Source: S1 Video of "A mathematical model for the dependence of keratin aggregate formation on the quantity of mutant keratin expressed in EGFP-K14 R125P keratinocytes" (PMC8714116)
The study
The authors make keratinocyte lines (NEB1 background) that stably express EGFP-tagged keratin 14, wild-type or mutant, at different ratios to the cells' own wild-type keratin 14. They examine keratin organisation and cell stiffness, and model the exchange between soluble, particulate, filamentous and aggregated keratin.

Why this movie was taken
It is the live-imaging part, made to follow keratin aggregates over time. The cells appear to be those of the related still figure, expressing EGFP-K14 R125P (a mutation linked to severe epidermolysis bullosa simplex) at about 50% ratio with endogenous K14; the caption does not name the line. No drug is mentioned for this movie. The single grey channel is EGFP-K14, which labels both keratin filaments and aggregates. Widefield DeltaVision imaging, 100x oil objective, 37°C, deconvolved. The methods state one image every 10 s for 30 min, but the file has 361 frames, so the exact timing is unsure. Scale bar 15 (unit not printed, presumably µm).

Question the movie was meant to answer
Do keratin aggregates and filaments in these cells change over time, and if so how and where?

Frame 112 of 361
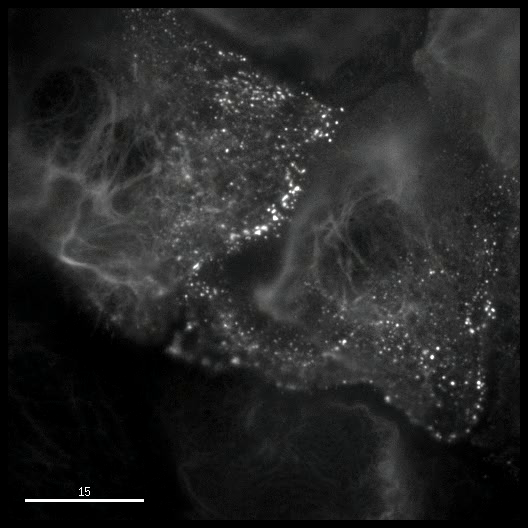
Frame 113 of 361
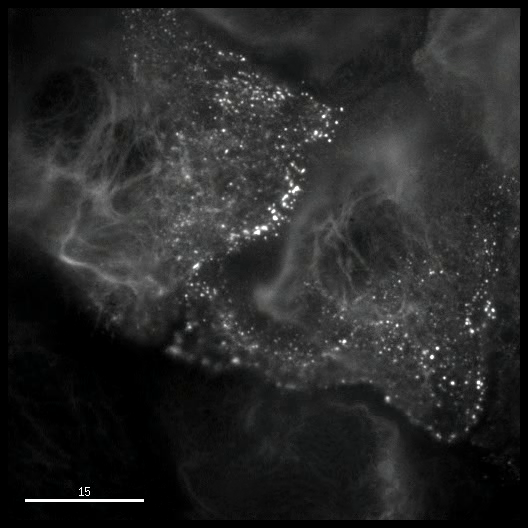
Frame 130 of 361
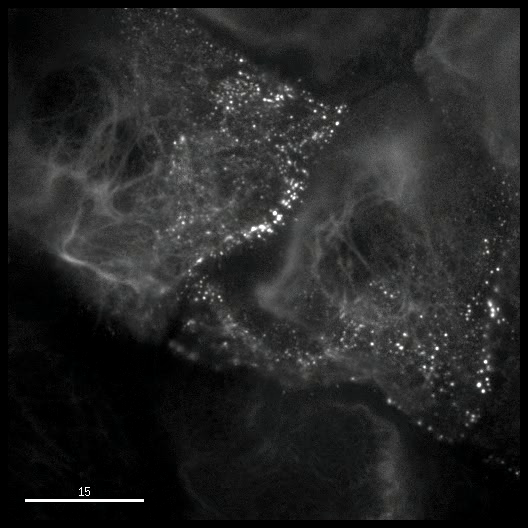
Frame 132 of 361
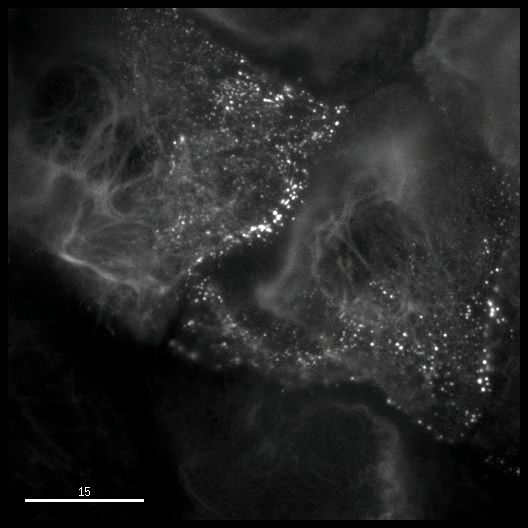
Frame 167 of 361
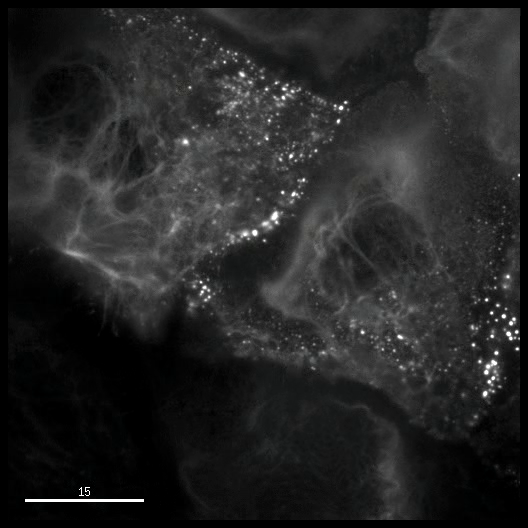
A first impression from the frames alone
A curved file of keratin granules is replaced in place by a continuous thin keratin line. Frames: at 83-134 this contour carries a file of separate dots and one elongated body. By 132-165 a thin line with dots on it follows the contour, and by 186-217 it is a smooth continuous curved line with almost no dots. The notes describe the file and the later bundle separately but do not link them. Inference: this may be local conversion of mutant granules into filament, or filament assembly on a granule-seeded edge. That would be notable because R125P is known to impair elongation. Alternatives are an existing filament coming into focus as the edge curls, or cortical soluble signal seen edge-on while the granules leave.

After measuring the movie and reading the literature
Keratin granules fade near a new edge filament
At one curved edge of one skin cell carrying a mutant keratin, bright keratin granules slide along the edge and fade, and a keratin bundle is later seen along much of that edge, but the bundle could be measured at only one of the three places where a granule faded, and the paper's own figure already shows it.

Decisive tests first: photoconversion, z-stacks and a membrane marker are not available, and the one test of conversion that could be run was positive at only 1 of 3 sites. This is one edge of one cell.

In keratinocytes expressing mutant K14 R125P, keratin gathers into short-lived granules at the margin. The first reader saw a file of granules on a concave edge give way to a continuous line, and suggested that granules become filament there.

The granules do go. Dot-bright pixels on the contour fall from 21-24% at frames 88-106 to none at frames 172-244. Of nine bright tracks on the contour, six drop to a third or less of their maximum, five of them still on the contour. The largest falls from 5243 to 668 units over frames 116-151 without widening.

The replacement is not in place. Eight of 14 contour tracks move along the edge at least twice as fast as the rising cell body would carry them. Nor does a line usually mark where a granule died. One granule is followed by a ridge above a parallel path inside the cell, and even there the ridge sinks to that level at frames 188-202; at the other two, including the largest, no consistent ridge appears through frame 223. In the upper half the early line is only the step between cell and dark gap. In the lower half a true ridge is present in part from about frame 132, but one stretch stays weak until about frame 190, so a clean advancing front was not measured; the impression that the line starts at the lower-left network rests on the images.

A real bundle does result: by frames 255-340 it leaves the edge and enters the cytoplasm. Reference areas show no loss of sharpness, but the lamella below blurs or vanishes, so an existing filament swept to the edge by retraction remains the main rival.

The best account is that granules end their usual life on this edge while a network-connected bundle is gathered or extended along it. Sliding, fading and the later bundle are seen; dissolution and any transfer of keratin are untested.

The source paper already shows this. Fig 2C contains this line and Fig 2D its arrowed continuation, captioned as new filaments where aggregates had been, and the authors' reply says the same of the video. Fig 3 and the supplements add nothing on this edge. A sister paper reports R125P particles being processed or incorporated into filaments within minutes, and granule growth and disassembly are quantified for R125C. What is left is a caution: at this edge, local succession is weak evidence for conversion.

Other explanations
1. A pre-existing filament swept to the edge or brought into focus by retraction. For: the network moves 13 px over f100-217; corner sharpness falls 16.5 to 2.0 at f90-150 and margin granules blur, though granule loss also lowers this index. Against: left-network (3.7-4.4) and lower-cell (1.1-1.8) sharpness show no trend and dot widths do not change. Cannot be excluded without z. About 25%.
2. Local conversion of granules into filament. For: site B, A's alignment, and PMC7177522 saying particles are processed or incorporated. Against: no ridge at 2 of 3 fade sites. About 10%.
3. Edge-on soluble or cortical signal. For: the upper half is only a step at f156-190 and u68-80 never clearly exceeds null. Against: true ridge in u20-32 and u44-56, and a later bundle inside the cell. About 5% for the whole line, likely for the early upper half.
4. Granules slide off the contour before the line. Partly true: most tracks move, and 1 of the 6 strongly faded tracks ends 7 px off the contour. Not true of A and B. About 5% as the whole account.

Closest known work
Nearest: PMC8714116 (source, opened), same cells and same line in Fig 2C-D. Left as new: only the tracks and the fade-site test at this edge, which weaken the conversion reading.
PMC7177522 (opened at passages): EGFP-K14 R125P; particles form at the periphery, assemble, and are processed or incorporated into filaments within minutes; the Movie S1 legend says some seem to merge with filaments. Same construct and general claim; not this edge.
PMC7840912 (opened at passages): K14 R125C granules in MCF-7, about 30 min life, fast disassembly, inward motion with actin flow. Here 8 of 14 contour tracks also move along the edge.
PMC7924876 (opened at passages): HaCaT keratin particles at hemidesmosomes elongate and join into a submembraneous scaffold; not mutant granules.
PMC7010626 (abstract only): filament formation at new desmosomes.

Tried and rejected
Ridge response alone: a step edge of about 30 grey levels gives a similar response (5-7), so peak-minus-inside against a parallel path was used instead. That test is itself noisy: the null path crosses filaments and granules (up to 34), its inside band is 2.5-5 px, and the contour path limit makes u68-80 unreliable after about f230. My earlier statement of a true ridge in the whole lower half by f132 was too wide: u32-44 does not show it until about f190. Fixed-strip fits at f172, 180, 220, 228 locked on a neighbouring granule cluster. The A track jumps to another dot after f151, and the automatic track to f159 may include this. One of the 14 tracks (u16 to 23, f96-199) moves at body speed and may be a network spot rather than a granule. The dynamic path is invalid after about f280. No mass balance: saturation and display scaling.

